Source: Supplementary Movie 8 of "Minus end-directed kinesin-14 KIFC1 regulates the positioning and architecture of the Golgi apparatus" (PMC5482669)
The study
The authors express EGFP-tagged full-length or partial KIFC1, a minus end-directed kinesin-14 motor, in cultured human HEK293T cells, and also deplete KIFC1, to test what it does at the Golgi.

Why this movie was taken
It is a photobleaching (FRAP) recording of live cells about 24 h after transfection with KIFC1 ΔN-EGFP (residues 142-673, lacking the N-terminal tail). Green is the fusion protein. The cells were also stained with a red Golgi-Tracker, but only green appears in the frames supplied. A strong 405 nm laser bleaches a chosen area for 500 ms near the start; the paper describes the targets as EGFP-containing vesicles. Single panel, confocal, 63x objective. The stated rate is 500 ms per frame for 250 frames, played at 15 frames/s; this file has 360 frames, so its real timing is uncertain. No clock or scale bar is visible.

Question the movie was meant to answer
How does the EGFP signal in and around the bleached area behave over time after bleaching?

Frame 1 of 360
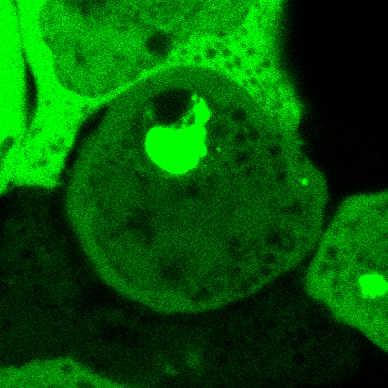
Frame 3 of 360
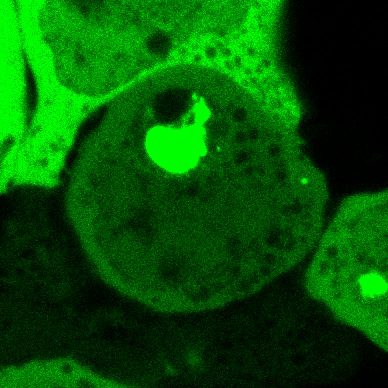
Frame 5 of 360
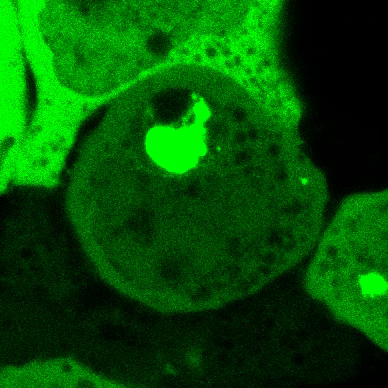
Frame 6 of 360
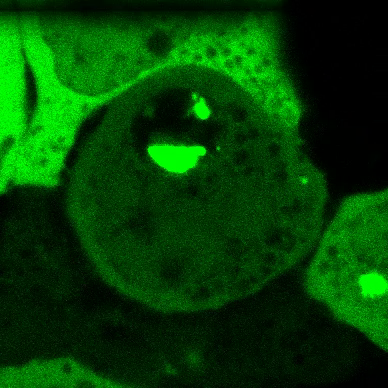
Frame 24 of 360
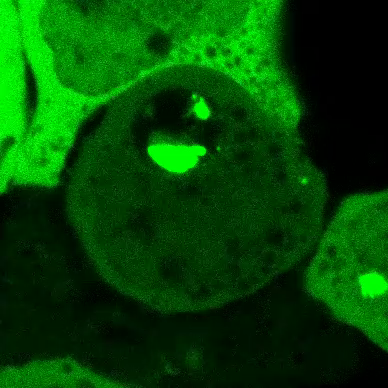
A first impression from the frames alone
A zone beside the mass with cytosol-like signal before bleaching goes dark and never refills. Seen: before the pulse, the area beside the compartment and upper mass has signal similar to ordinary cytosol, with only the compartment itself clearly dark. From frame 6 a wider dark zone surrounds the compartment and fringe and persists to frame 360, while open cytosol farther out remixes by frame 24. My notes explained this as organelle exclusion or lost glow. Simple exclusion predicts the zone should have been dark before the pulse as well, unless glow or out-of-focus mass filled it. Inference: it may hold a weakly labelled but non-exchanging pool, such as motor on packed membranes or a shell around an inclusion, or protein inside a closed compartment. That would be a third pool besides free cytosol and dense mass.

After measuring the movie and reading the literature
Dark strip beside a bleached mass, cause unsettled
In one cell, a strip beside a bright protein clump went dark when the clump was bleached and brightened only slightly afterwards, but lost glow, draining of nearby mobile protein and spread of the bleach could not be separated, so a stuck pool of protein is neither shown nor excluded.

The test that mattered most came out against my first reading. I had argued that the dark strip is mainly lost glow from the bright mass. A glow profile fitted to the neighbouring dark compartment overpredicts the halo on the mass's unbleached sides in 3 of 3 sectors from 3 to 12 px; at 6-9 px below the mass it predicts 42 units where 23 are seen. I withdraw 'mostly glow'.

What is seen, in 1 of 1 targeted cell and on 2 of 2 flanks: the strip goes dark with the bleach. The left flank falls from 75 to 17 and the right from 74 to 25, unsaturated, with drift no more than 0.4 px. Loss falls with distance from the mass. The strip was already somewhat dim (0.80 and 0.93 of same-side cytosol, 0.67 in the left outer part).

'Never refills' is not settled. Relative to cytosol both flanks rise, left 0.25 to 0.47 and right 0.46 to 0.58. Yet glow from the mass's recovering fringe could account for up to 7.0 of 9.8 raw units on the left and 1.4 of 2.1 on the right. Fading during imaging hides true refill, so neither full arrest nor genuine exchange is shown.

The cause is untested. I favour ordinary bleaching effects together, about 60%: some glow, depletion of mobile protein, bleach spread where the box meets the left strip, and slow exchange. Figure time labels imply up to about 5 s between the frames flanking the bleach, and cytosol outside the box fell from 94 to 62, then recovered to 70. A poorly exchanging pool remains at about 20% in any form; with glow weakened as an explanation, it is less improbable than I first said.

Repetition is poor. Movie 7, 1 cell with another construct, shows broad depletion but no discrete collar. In unbleached Movie 3, 0 of 3 clear masses show a dark collar; 1 of 1 unbleached neighbour in this movie shows a shallow dip. One spot near the box stayed bright after the bleach but later faded to 112, so its fixity is unproven.

The paper shows the zone in Fig. 5B without comment and plots only the box. Diffusion during bleaching and depletion around bleached areas are known. Left as new is one unmeasured strip without an established cause. Bleaching the strip alone, at lower gain, with a z-stack and a free-EGFP control, would decide it.

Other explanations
1. A weakly labelled, poorly exchanging pool (membranes, shell or closed compartment), about 20%. For: glow fails its validation, so more of the loss may be real protein; the right flank's ratio rises only 0.46 to 0.58. Against: loss is graded; the zone was already dim; no marker or separate bleach; not repeated in Movie 7.

2. Direct bleach spread beyond the box as the main cause, about 15%, and likely a contributor on the left. For: the left zone straddles the edge. Against: sharp edges in the mass and lobe, though saturation weakens this; 1 of 1 bright spot about 12 px right of the box and just below its lower edge kept 156 of 187 while the flank lost two thirds. That spot later fell to 112 as its surround fell 92 to 54, so whether it is fixed is untested.

3. Glow alone, about 5%. The compartment profile underpredicts flank loss in every bin at corrections 1.0-1.4 yet overpredicts the unbleached sides out to 15 px.

4. Drift, focus or repeated frames, <3%: drift <=0.4 px; no repeated frames; the far region lost only 18% (61 to 50).

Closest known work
Nearest: PMC6451077 (passages opened): bleaching time is non-negligible, so diffusion and binding during bleaching alter recovery; finite bleach resolution and imaging loss are modelled. Same mechanism; differs in having no saturated mass or collar.
PMC3557157 (passages opened): depletion zones around a bleached area and inclusion bodies under repeated bleaching; different protein and protocol.
PMC5482669 (source, passages opened): same cell, reports only the static mass.
PMC3152574 (passages opened): alpha-synuclein aggregates >80% immobile, about 16% recovery; no flank in passages read.
PMC5144149 (passage opened): Cav1-GFP aggresome in a vimentin cage; no FRAP passage returned.
Left as new: only the unmeasured strip beside this one mass, with no established cause.

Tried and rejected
- Claim withdrawn: that glow explains at least half of the loss. Its profile failed on 3 of 3 unbleached sectors out to 12 px.
- First glow fit included mass-edge pixels and overpredicted 6-7 fold in the left flank; refitted, rms 10-14.
- Same fit inside Movie 7 gave absurd near-mass values (thousands or more) because its compartment barely constrains narrow blur; unusable. Movie 8's profile applied there gave left 41, 25, 14, 9 against 47, 31, 27, 27 at correction 1.2, but 26, 10, 5, 4 at 1.8, so it decides nothing.
- Movie 3: automatic segmentation gave 20 objects, many being edges of saturated cytosol; only 3 visible perinuclear masses (objects 30, 34, 35) were counted, and all fall steadily outward. Averages run all round each mass, so a one-sided collar could be missed.
- Normalising to x120-200, y210-240 inflated left refill (0.33 to 0.70); that area looks nuclear, so same-side cytosol is used.
- Fringe glow versus true refill could be bounded, not separated.
- Four searches found no report of such a zone.
- Cannot be run here: bleaching only the strip, lower gain, z-stack, free-EGFP control, membrane marker, the raw red channel.

